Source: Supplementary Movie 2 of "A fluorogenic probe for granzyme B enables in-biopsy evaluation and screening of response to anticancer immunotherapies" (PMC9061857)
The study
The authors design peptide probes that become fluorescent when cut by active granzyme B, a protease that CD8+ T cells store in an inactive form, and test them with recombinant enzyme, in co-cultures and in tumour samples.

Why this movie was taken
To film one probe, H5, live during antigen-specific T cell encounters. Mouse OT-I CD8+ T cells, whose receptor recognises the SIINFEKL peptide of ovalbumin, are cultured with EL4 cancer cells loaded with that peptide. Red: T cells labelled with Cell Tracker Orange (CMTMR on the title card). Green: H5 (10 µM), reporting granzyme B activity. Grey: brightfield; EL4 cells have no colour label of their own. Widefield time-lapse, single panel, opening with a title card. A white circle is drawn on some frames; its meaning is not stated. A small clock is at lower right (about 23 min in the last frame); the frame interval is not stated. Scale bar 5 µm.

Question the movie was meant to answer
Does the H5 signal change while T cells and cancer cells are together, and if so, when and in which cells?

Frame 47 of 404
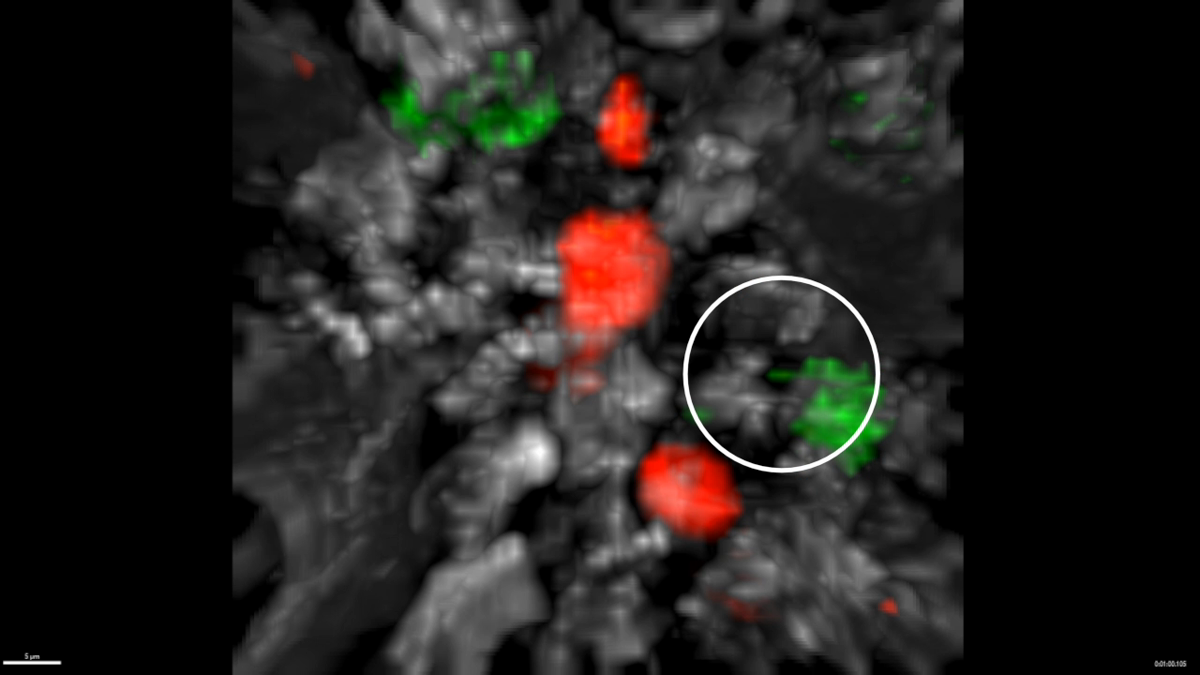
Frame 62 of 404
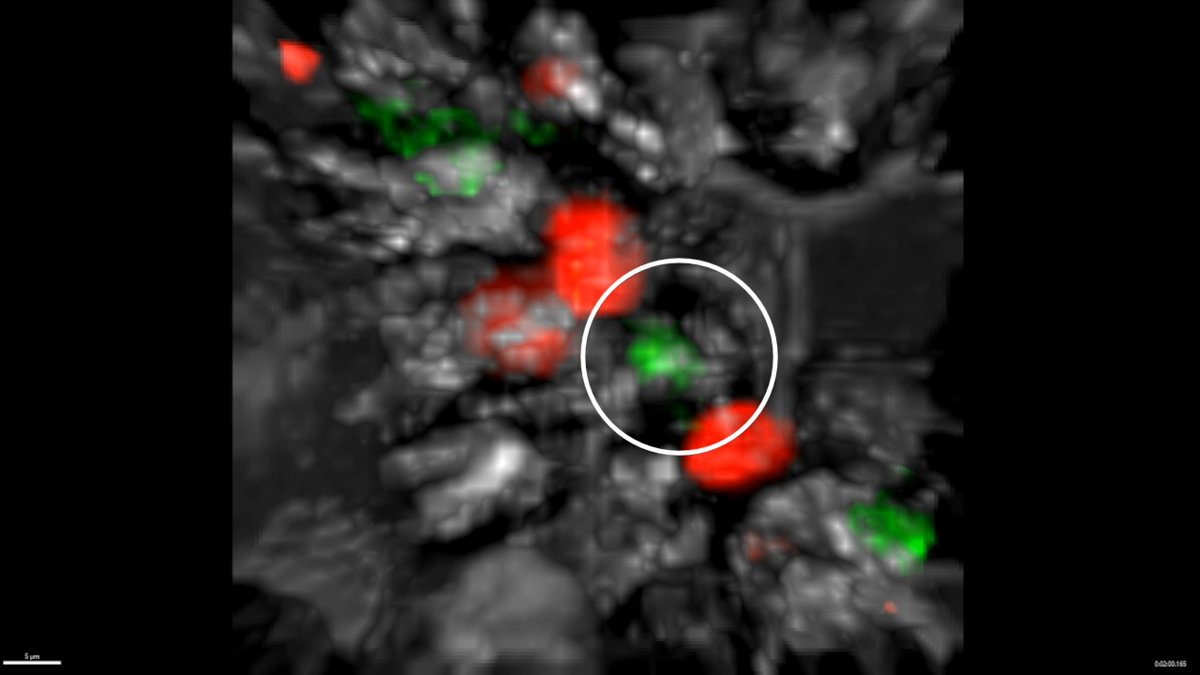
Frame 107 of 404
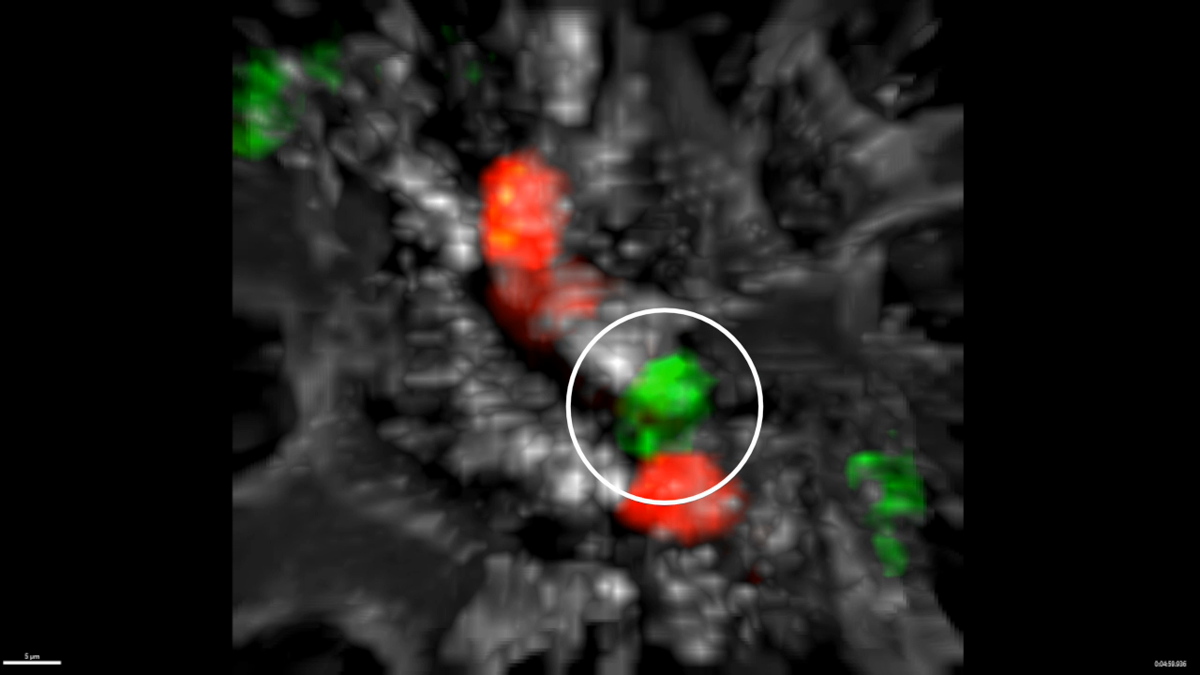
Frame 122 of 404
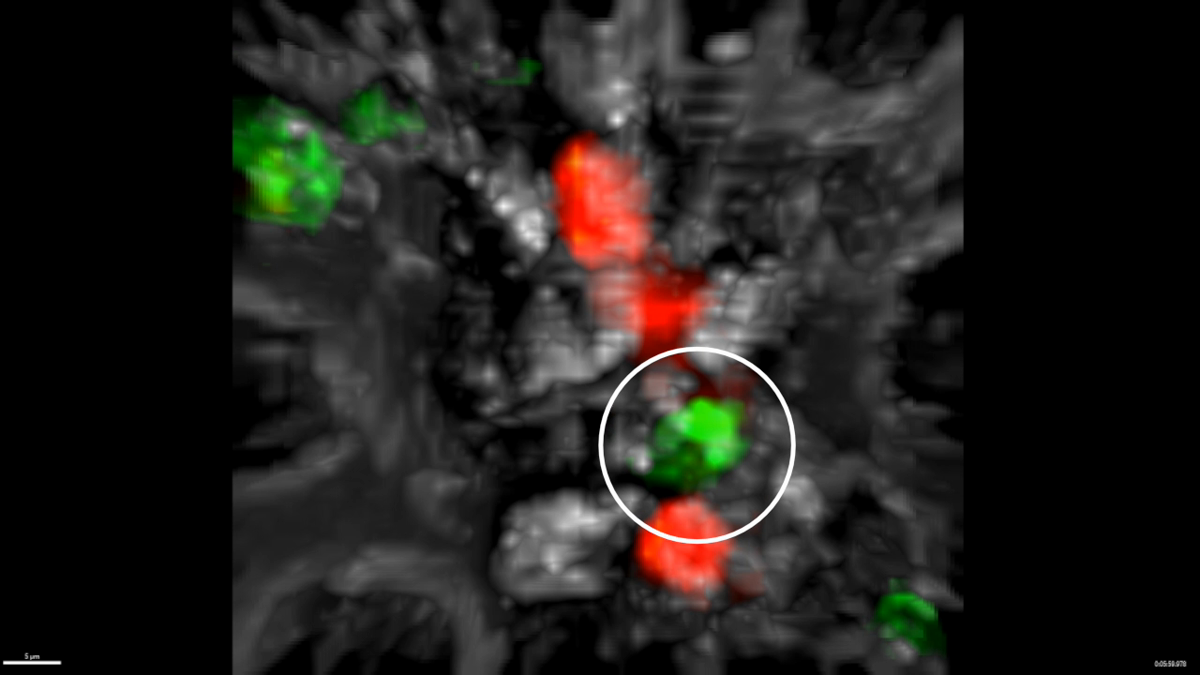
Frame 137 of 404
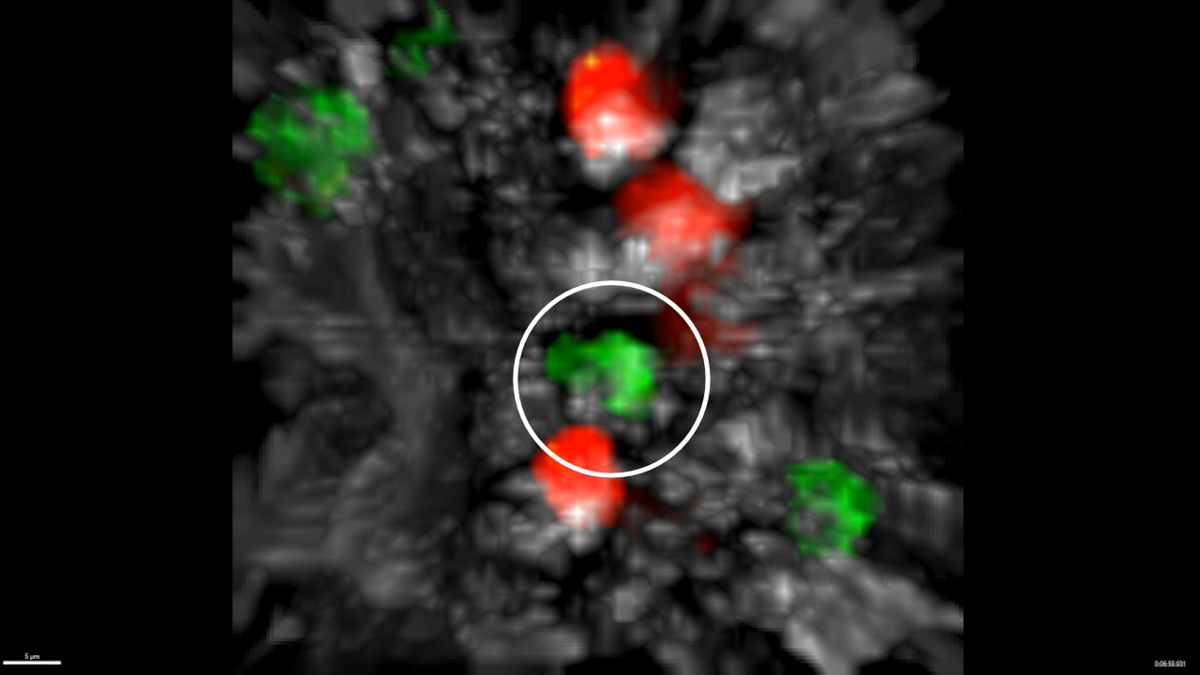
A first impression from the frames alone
Switch-like rise of H5 in one target, from specks to a filled cell in about two minutes. Seen: only specks at 3 min, a dim mottled body at 4 min and a bright mass by 5 min, about twelvefold above the 3 min level, while other H5-positive cells do not rise comparably. Known: granzyme B delivered through perforin acts in the target cytosol within minutes. Inference: one dominant delivery, with the protease working in the recipient rather than in the T cell. Sampling once a minute and a turning view leave the true onset and slope uncertain.

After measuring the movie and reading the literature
Granzyme signal brightens in one attacked cell
In this film one unlabelled cell touching a killer T cell probably gained a lasting granzyme B signal within five minutes, but the "twelvefold, two-minute switch" compares the peak with a momentary dip, so neither its speed nor the number of deliveries can be read from it.

Killer T cells pass granzyme B into the cells they attack, and H5 lights up where that protease is active. The first reader saw one unlabelled cell, wedged against a red OT-I cell, go from specks to a bright mass between 3 and 5 minutes, and proposed a switch: one dominant delivery, acting inside the target.

What cannot be tested comes first. The film has one such event, in one cell. There is no volume data, no unloaded target, no granzyme B- or perforin-deficient T cell and no pore dye. Its 404 frames are 25 images a minute apart, so the event rests on three images.

Measured as summed green excess, the cell reads 16, 262, 65, 287 and 760 at 1 to 5 minutes, then about 700 (SD 113, minutes 5-16), and never below 495 until 22 minutes. The twelvefold jump is in the pixels, but it starts from a dip: a green body was already there at 2 minutes. Against minutes 2 or 4 the rise is under threefold. Red signal, sharpness and neighbouring green cells do not all fall with the dip, so I infer that depth, focus or occlusion hides part of the cell.

Two further results weaken the claim. In coordinates fixed to the two red cells the target holds its place from 2 minutes on, but the layout changes between 1 and 2 minutes, when a bright green cell lay beside it. In Movie 1 an already bright target falls from 840 to 20 and returns to 546 within two frames while red is steady. The authors told reviewers these films needed constant refocusing and had no z-stacks.

I put a true gain of H5 in this cell at about 55%, and an already bright cell coming into view at about 35%. Seen: green, low then lastingly high, in a cell without red label. Untested: cell type, cytosolic cleavage, perforin, number of deliveries.

The surviving part is in the paper, which says H5 is silent and then gradually increases inside targets as synapses form. Its inhibitor control is in E0771 co-cultures. That the protease works in the recipient is its stated model and is known from CTLs with fluorescent granzyme B; minute-scale kinetics are known from NK targets. Fast volume imaging with a pore dye and unloaded targets would decide whether the step and plateau are real.

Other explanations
1. An already H5-positive cell moves, turns or focuses into view, including the bright right-hand cell of 0-1 min being taken for, or becoming, the target (about 35%). For: layout turns between 1 and 2 min; green body at 2 min nearly vanishes at 3 min; Movie 1 false recovery; authors cite constant refocusing and no z-stacks. Against: stable place beside the same T cell from 2 min; a separate right-hand green mass is also seen at 2-5 min; plateau of about 17 min.
2. True switch-like burst from one delivery (about 8%, a special case of the best explanation). For: 4 to 5 min step and plateau. Against: two intervals, one cell, dip.
3. Cell shrinkage or permeabilisation concentrating probe or product (under 10%, may coexist). No death dye here; staurosporine-killed E0771 cells stain little with H5 (Fig 2c).
4. Display saturation, codec noise, global dimming: rejected for this step. Bleaching cannot make a rise.

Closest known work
Nearest: PMC9061857 (source, opened): same probe, cells and target-restricted rise, called gradual.
PMC6092488 (opened): granzyme B reporters in single targets of NK92 cells; signal about 20 min before death, caspase-3 about 6 min later (23 cells), sampling 2-4 min. Differs: NK cells, genetic reporter, quantified.
PMC3695958 (opened): CTLs with fluorescent granzyme B, perforin-dependent transfer, active on a FRET reporter in the target.
PMC8410835 (opened): lymphoma killing called binary, solid targets need several sublethal hits; no H5-type readout.
PMC10108010 (opened): overlapping team, granzyme A probe, response to recombinant enzyme within minutes.
PMC10837176 (opened): granzyme B reporter in CAR T targets; needs perforin and granzyme B.
PMC3631668 (NK burst kinetics): not in the open collection, not tested. PMC10487497: search listing only.
Left as new: nothing secure; at most a one-cell, minute-scale trace of H5.

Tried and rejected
Treating 45 frames as 45 points: rejected, they are three images. Saturation, codec noise and global dimming: rejected. Movie 1 as a repeat: rejected because of focus jumps. Tracking in coordinates fixed to the two red cells: supports identity from 2 min, fails between 1 and 2 min. Using other green cells as a comparison group: rejected, they cross the edge or cannot be matched. True 3D integration: impossible from a 2D export. No unloaded-target or knockout movie exists in the set.

